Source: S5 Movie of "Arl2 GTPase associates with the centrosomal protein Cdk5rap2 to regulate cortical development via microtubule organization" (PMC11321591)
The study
The authors reduce or alter Arl2, a GTPase previously linked to microtubule assembly and to mitochondria, in mouse neural progenitor cells in culture and in the embryonic cortex, and test what it does there.

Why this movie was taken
It is part of the tests of microtubule behaviour in cultured mouse neural progenitor cells (isolated from E14 cortex). The cells express EB3-tdTomato, shown in grey; EB3 binds the growing plus ends of microtubules, so growing ends appear as moving bright comets. Top panel: shCtrl (scrambled control shRNA). Bottom panel: shArl2 (shRNA knockdown of Arl2). The shRNA constructs also carry GFP, which is not shown as a separate channel. Live imaging by super-resolution spinning disk confocal at 37°C. The printed clock (minute:second) runs from 00:00 to 02:27 over 83 frames, so about 1.8 s per frame. Scale bar 10 µm.

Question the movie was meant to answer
How do the growing microtubule ends behave, in speed, direction and number, in control cells and in cells with Arl2 knocked down?

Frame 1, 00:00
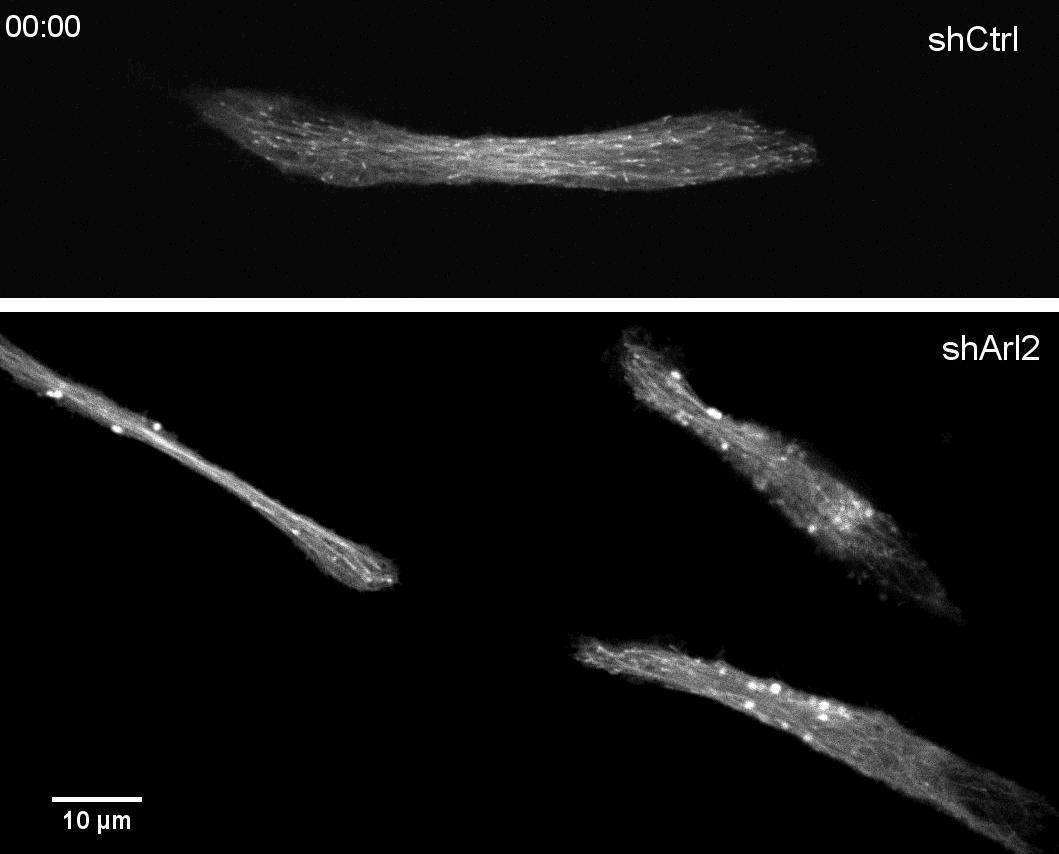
Neural progenitors build their elongated shape around long microtubules that run the length of the cell, serving as tracks for transport and guiding cell polarity. Each microtubule grows by adding αβ-tubulin dimers at its plus end. EB3 binds the newly added, GTP-like tubulin and leaves as that lattice matures, so a growing end carries a short EB3-tdTomato comet that should vanish when growth stops. In other systems Arl2 works with tubulin cofactors, notably TBCD, to assemble polymerisable dimers. Losing it could therefore starve growing ends, though its mitochondrial role could also act indirectly.

The control progenitor is growing many microtubules at once: dozens of short comets lie along its axis, from the narrow middle to both ends. In the three Arl2-knockdown cells microtubules persist, since EB3 faintly outlines long fibres, but distinct comets are sparser and clearest near some cell tips. More EB3 sits diffusely or along the fibres, which may mean fewer growing ends competing for it, or simply higher expression. The large round bodies, many near the cell margins, are too blob-like for comets and are probably EB3 aggregates or vesicular compartments. A still image cannot give speed or direction, so those await the next frames.

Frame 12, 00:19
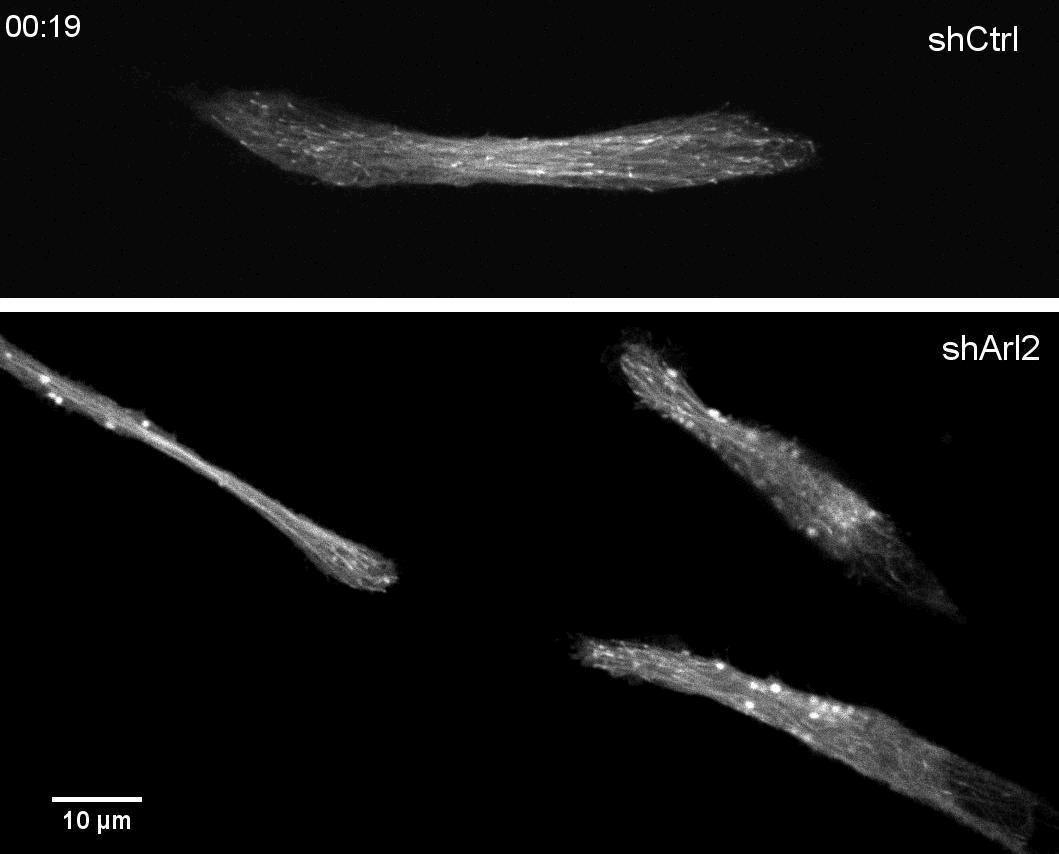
The control progenitor grows its microtubules outward, toward both of its ends. EB3 comets diverge from a zone in the broader part of the cell, away from the tapered tip, and advance at about 0.3 µm/s, toward the tapered tip through the narrow middle and toward the opposite end on the other side. Plus ends therefore point mainly outward, as expected if the array is organised from that zone, possibly by the centrosome, though no centrosome marker shows it. Comet numbers stay level, so new growth roughly balances growth that stops.

The Arl2-knockdown cells keep the outward direction but grow more slowly: EB3 streaks advance toward the narrow tips at about 0.1 to 0.15 µm/s, roughly half the control rate or less. Elsewhere EB3 mainly outlines fibres. Slow addition at each end fits limited tubulin supply but does not prove it. One cell has a persistent bright focus with fibres around it, perhaps its centrosomal region.

The round bodies shift only locally, so they are not comets; vesicular compartments or aggregates both remain possible.

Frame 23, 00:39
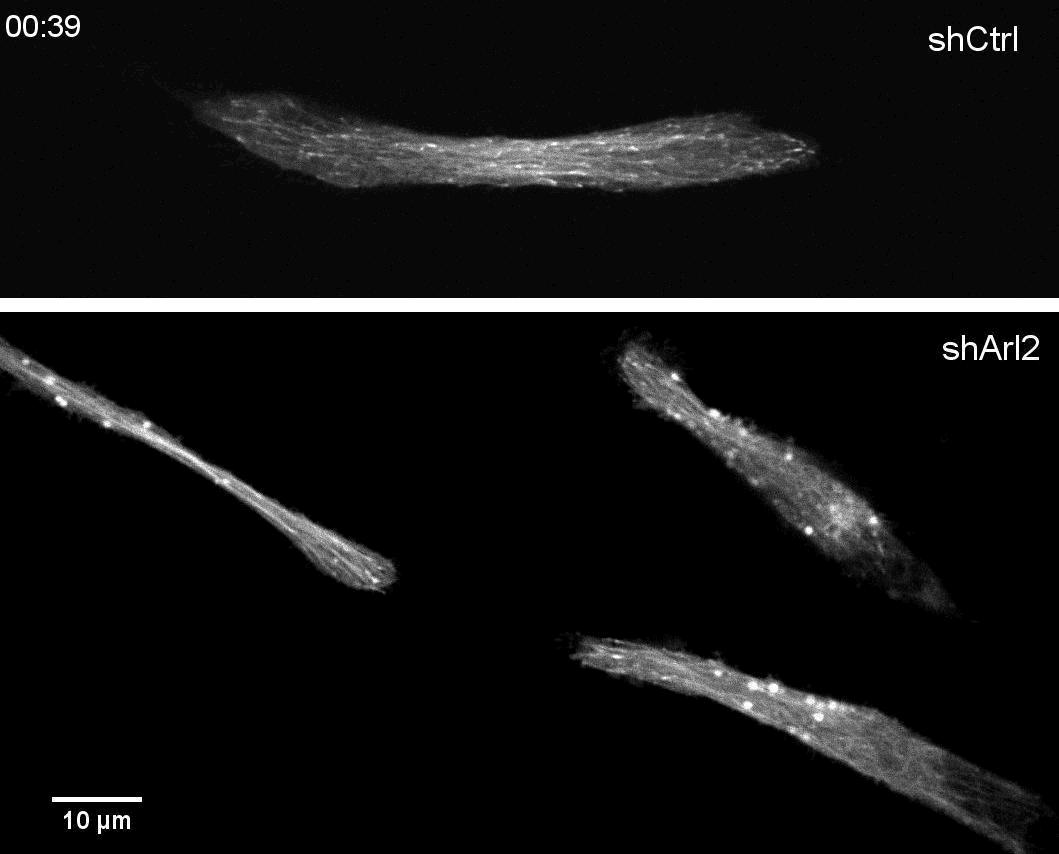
The control progenitor holds its growth at a steady state: EB3 comets keep running outward to both ends at much the same rate, near 0.3 µm/s toward the tapered tip and slightly slower toward the other end, along an outline that hardly changes. A single plus end at that speed covers about 6 µm in these 20 seconds, so the comets seen now are at new places or belong to new ends.

The knockdown cells keep their fibre bundles in nearly the same places, especially in the narrow necks, while sparser comets creep toward the narrow and rounded tips at roughly 0.1 to 0.2 µm/s. Arl2 loss has thus slowed plus-end growth without abolishing it or reversing its direction. Scarce polymerisable tubulin would give slow ends; a larger share of stabilised microtubules could add to the persistent lattice, and the two cannot be separated here.

The focus with surrounding fibres persists in one cell, still consistent with a centrosomal region. Near it, a round body brightens and then stays put, probably by moving into focus, unlike a travelling comet.

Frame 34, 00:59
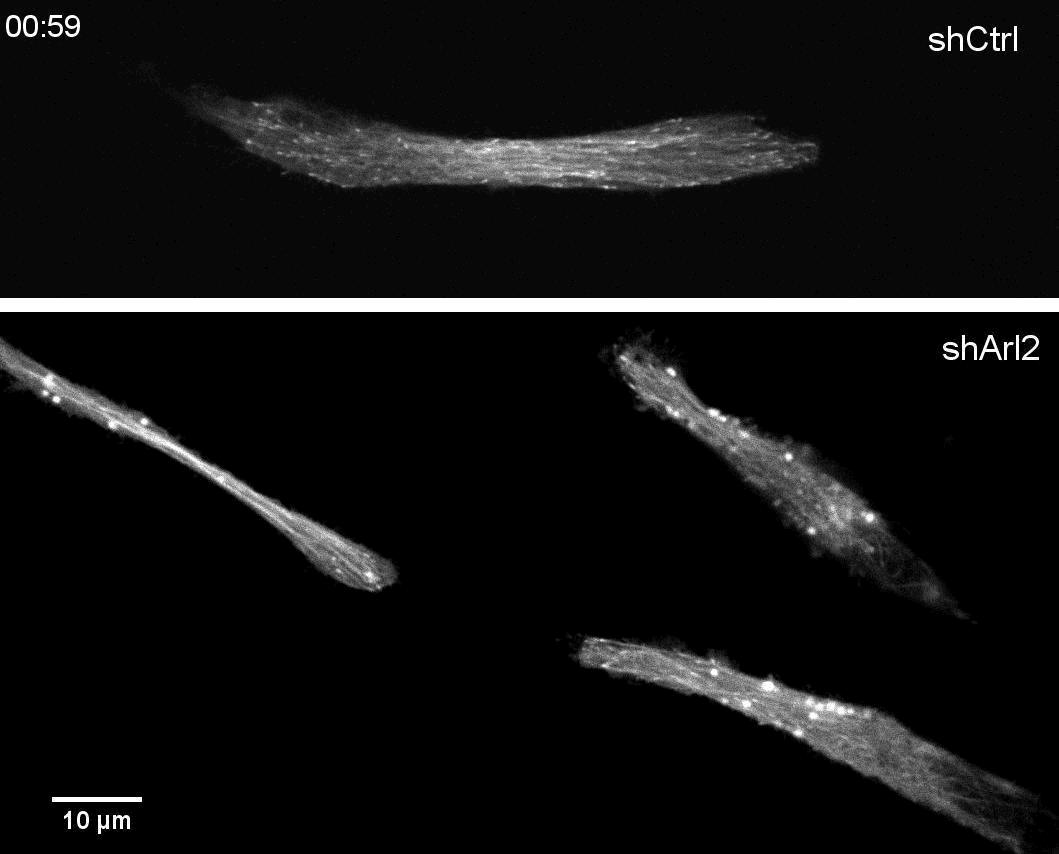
The control progenitor keeps sending growing plus ends into its tapered tip, where some follow the cell margin and curl round inside the extremity at about 00:48 to 00:54. These ends probably meet the cortex, are deflected by it and grow on along it before stopping. Distinct comets at the extreme tip change only slightly in number by 00:59, although they look dimmer, so arrivals and losses stay nearly balanced. The outward rate holds near 0.3 µm/s.

The knockdown cells still grow microtubules slowly toward their narrow tips, at about 0.1 to 0.15 µm/s, while the fibre bundles in the necks barely move. In the cell with the presumed centrosomal focus, curved fibres become clearer in the faint far end, which reaches slightly further out. This could be slow protrusion or that end settling into the focal plane. A small round EB3-free spot, probably a vacuole or other organelle, becomes visible in its narrow end by 00:59.

Two neighbouring round bodies in the lower cell come together into one brighter spot, by fusion or overlap. Such mobility favours vesicular compartments; red proteins released from fusions can persist in lysosomes (PMC10085801), so the bodies need not reflect Arl2 loss.

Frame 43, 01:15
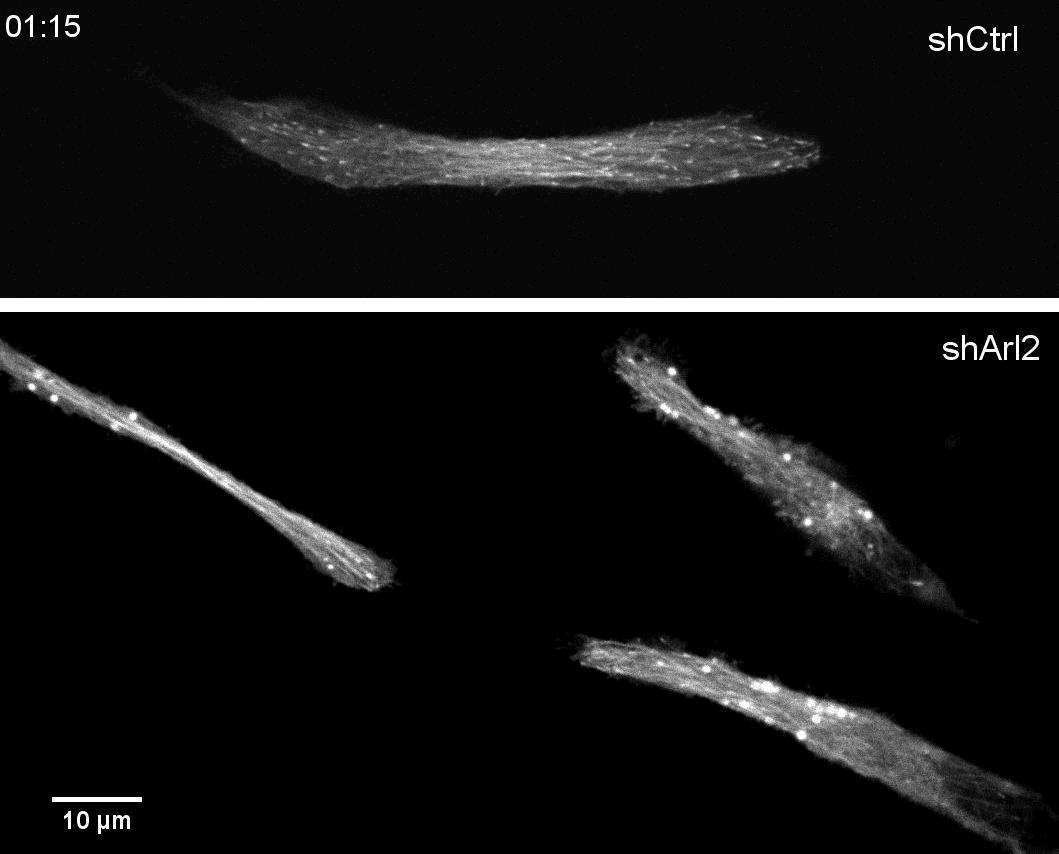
The control progenitor packs more growing ends into its tapered tip: EB3 comets at the extremity rise from about 8 at 00:59 to about 12 by 01:15. Arrivals therefore briefly outpace losses, while comets stay abundant elsewhere and the outward rate is unchanged at about 0.3 µm/s.

The knockdown cells still show mostly persistent fibres with sparse, slowly advancing comets. In the cell with the presumed centrosomal focus, a short bright streak appears abruptly in the faint far end at 01:15, with nothing like it there one frame earlier. A plus end growing at the slow rate of these cells should have been seen approaching over several frames, so a fast-moving carrier or something coming into focus is likelier.

In the knockdown cell with the long thin neck, some round bodies shift 1 to 1.5 µm away from its rounded tip while neighbours stay put. That selective movement suggests vesicle transport rather than whole-cell drift. The paired bodies that seemed to join in the lower cell now look like an elongated cluster again, so overlap is likelier than fusion.

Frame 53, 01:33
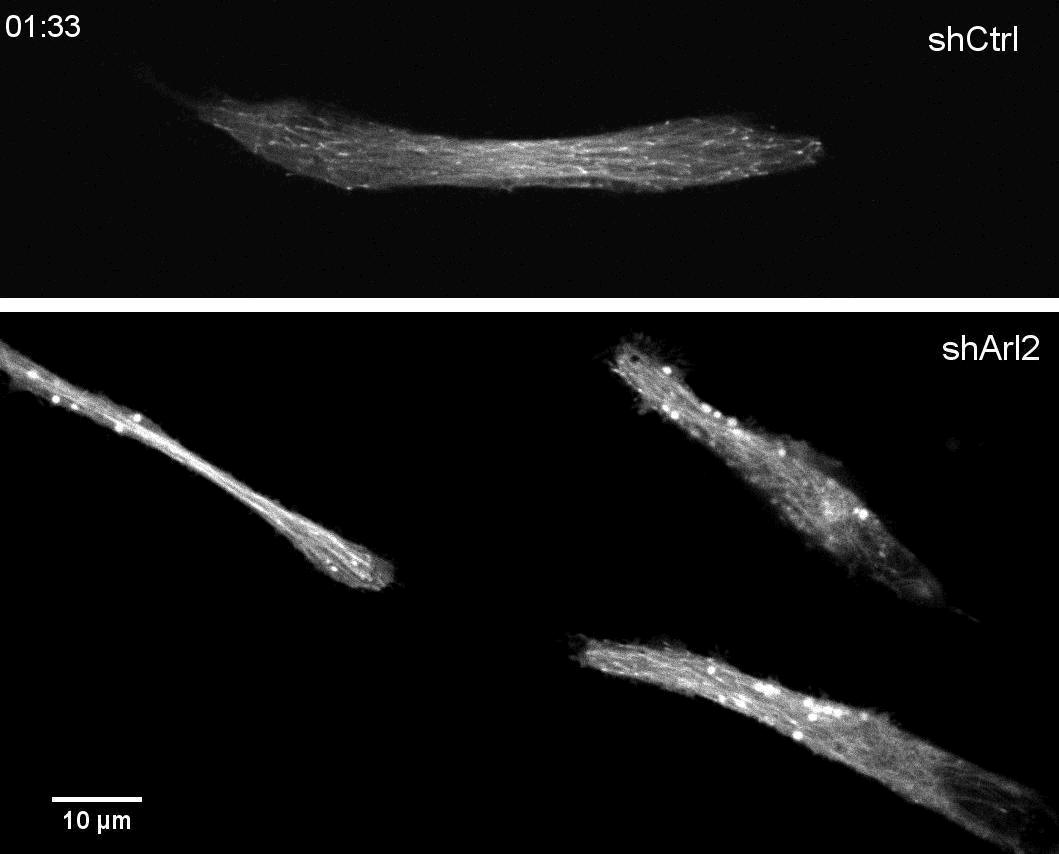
The control progenitor loses the extra ends from its tapered tip: EB3 comets there fall from about 11 or 12 near 01:24 to about 7 by 01:33, some curling at the extremity, yet remain plentiful elsewhere. Many of the ends that arrived have probably stopped or turned at the cortex.

In the knockdown cell with the presumed centrosomal focus, the far-end streak runs inward toward the cell body, about 4 µm between 01:15 and 01:17 and a further 2 µm by 01:19. At 1 to 2 µm/s it is far too fast for a growing plus end here and suggests a motor-driven vesicle. Its inward course would suit dynein, which is not tested. The focus itself persists, with fibres converging on it.

Short EB3 streaks are clearer in the narrow end of the lower knockdown cell and creep toward its tip at about 0.13 µm/s, so plus ends still grow slowly among its persistent fibres. In its broad end, fibres curve around a dark oval, possibly the nucleus, which would exclude cytoplasmic EB3. The clustered round bodies there mostly hold their arrangement, unlike comets.

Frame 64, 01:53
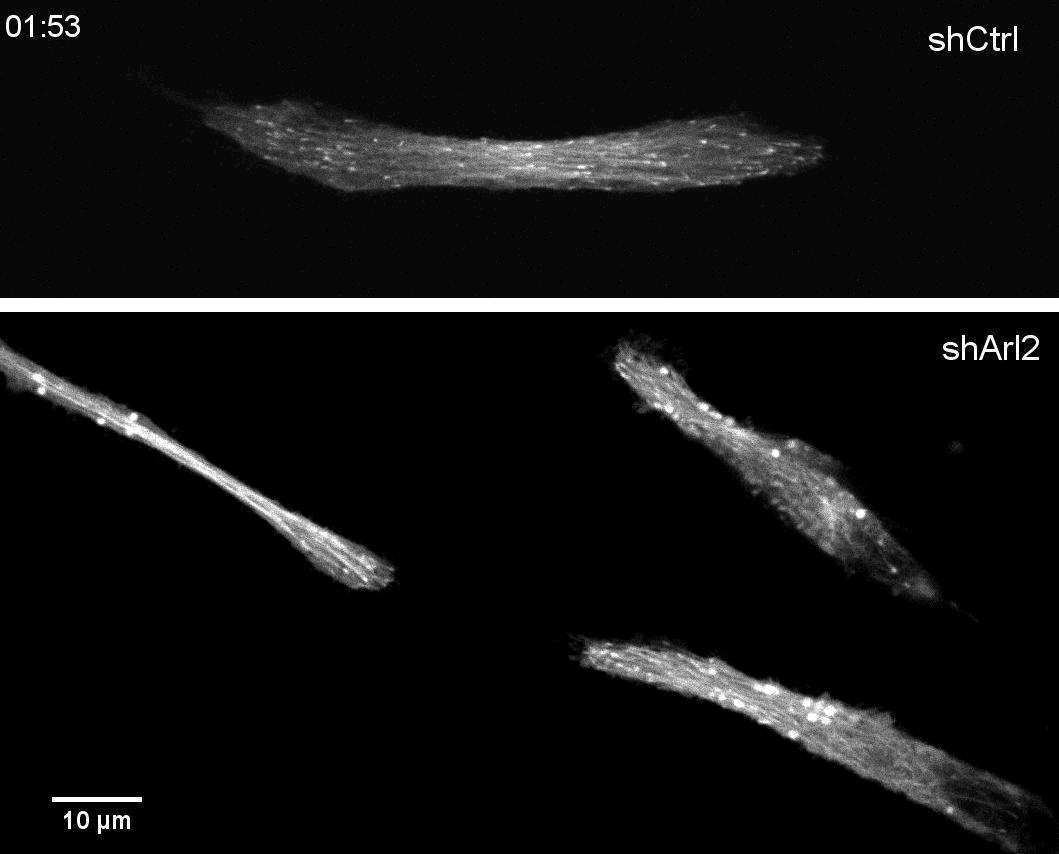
The control progenitor keeps growing ends running outward at about 0.3 µm/s along its whole length. Its tapered tip stays relatively sparse, with about 6 to 8 comets at the extremity from 01:33 to 01:53, so arrivals and losses balance at a lower level than near 01:15.

In the knockdown cell with the presumed centrosomal focus, a faint streak lies along a fibre in the far end and creeps tipward by roughly 1 µm from 01:40 to 01:49, about 0.1 µm/s. That matches the slow growth in the other knockdown tips, so it is probably a plus end. A separate bright round spot there moves the other way, inward by about 2 µm between 01:49 and 01:53, several times faster, and is probably a vesicle. Slow ends still fit limited tubulin supply.

In the long-necked knockdown cell, round bodies redistribute along the process by a few micrometres in both directions, while others stay near their places. In the lower cell, the elongated cluster regroups into a compact one. Both suggest mobile vesicles, so some microtubule-based transport probably persists, as lysosome movement did after ARL2 depletion in HeLa cells (PMC4050054).

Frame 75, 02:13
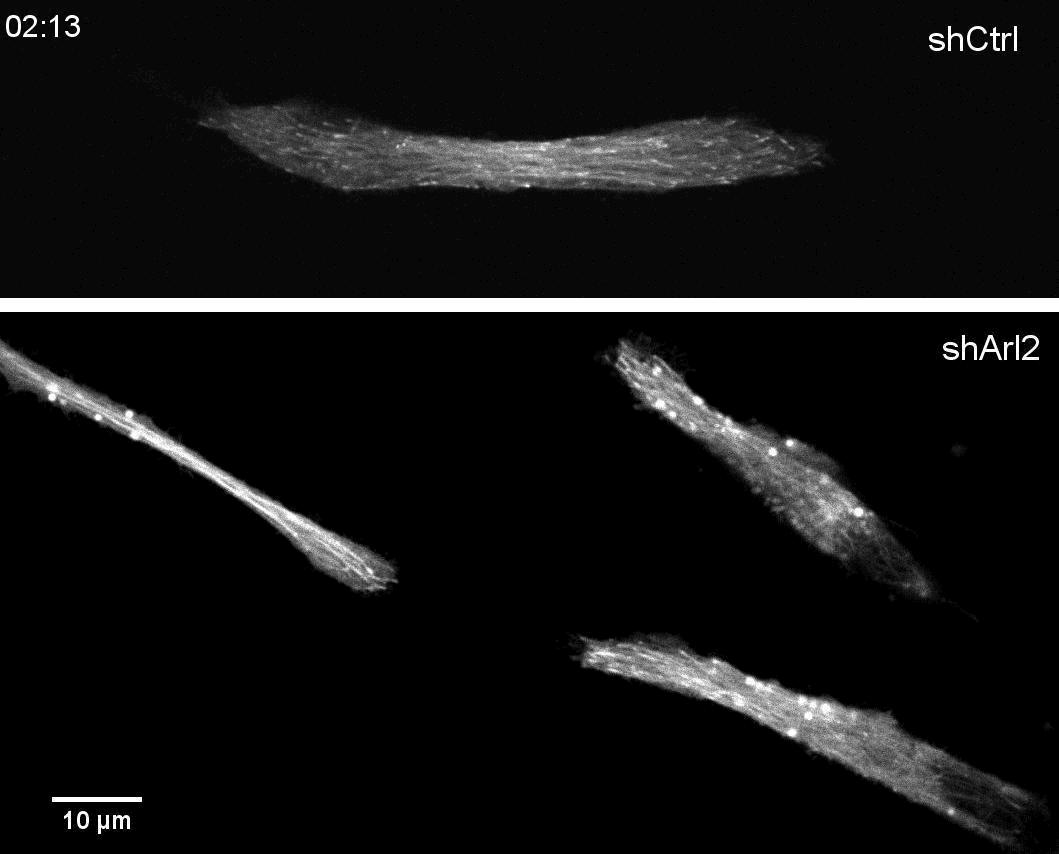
The control progenitor still grows microtubules along its whole length. EB3 comets in the tapered tip become more numerous near 02:04, and by 02:13 some curve along its upper margin. EB3 looks more continuous in that frame, but the comets keep advancing outward at about 0.3 µm/s, so growth has not slowed.

In the knockdown cell with the presumed centrosomal focus, the bright far-end spot hops sideways at 01:55, pauses for a few seconds, then drifts toward the tip and partly back before vanishing after about 02:05. This stop-and-go wandering suits a vesicle, not a plus end. A mesh of curved fibres remains. Thin hooked protrusions stand out on this cell's flank from about 01:57, probably actin-based and transient.

Longer EB3 streaks stand out in the lower cell's narrow end and still move tipward at only about 0.1 to 0.15 µm/s, so growth persists slowly despite Arl2 loss.

The lower cell's compact group of round bodies loosens. In the long-necked cell, one pair moves about 1.5 µm toward the rounded tip while neighbours barely shift, supporting vesicle transport.

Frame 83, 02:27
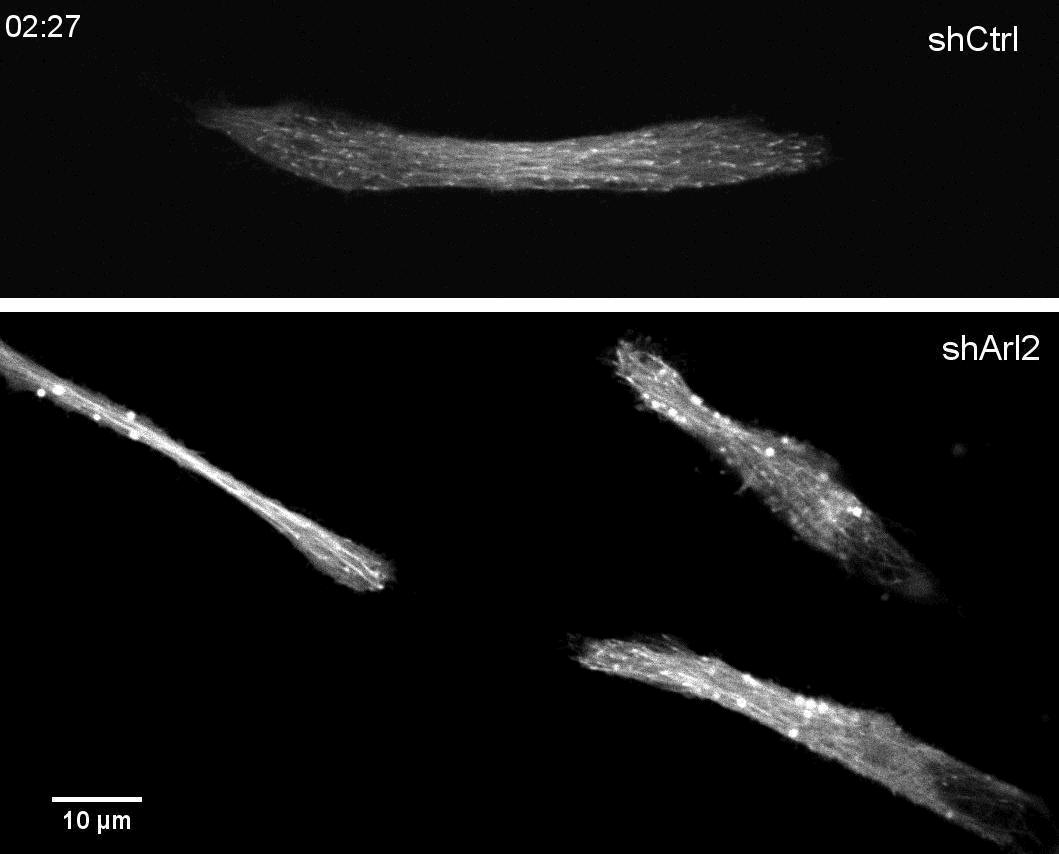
The control progenitor ends the movie still growing microtubules throughout its length: separate EB3 comets fill the tapered tip from about 02:18 to 02:27, mostly aligned with the cell axis and moving outward at 0.3 µm/s or slightly more. Its growth has not run down over the recording.

The knockdown cells also keep growing plus ends outward, at about 0.12 to 0.17 µm/s in the tips, with short EB3 streaks still changing in the lower cell's narrow end. In the cell with the presumed centrosomal focus, EB3 draws a loop in the narrow end by 02:23 to 02:27. The loop runs round a small EB3-free spot present there since about 01:00, so the microtubules are probably skirting an organelle under the cortex. A spiky protrusion is again clear on its flank, probably actin-based.

In the long-necked cell, two adjacent round bodies separate by over 1 µm, again favouring independently moving vesicles. Across the movie, Arl2 knockdown leaves plus ends growing outward but at roughly half the control speed or less, with fewer distinct moving comets. Limited tubulin supply would explain slow ends but remains inferred.

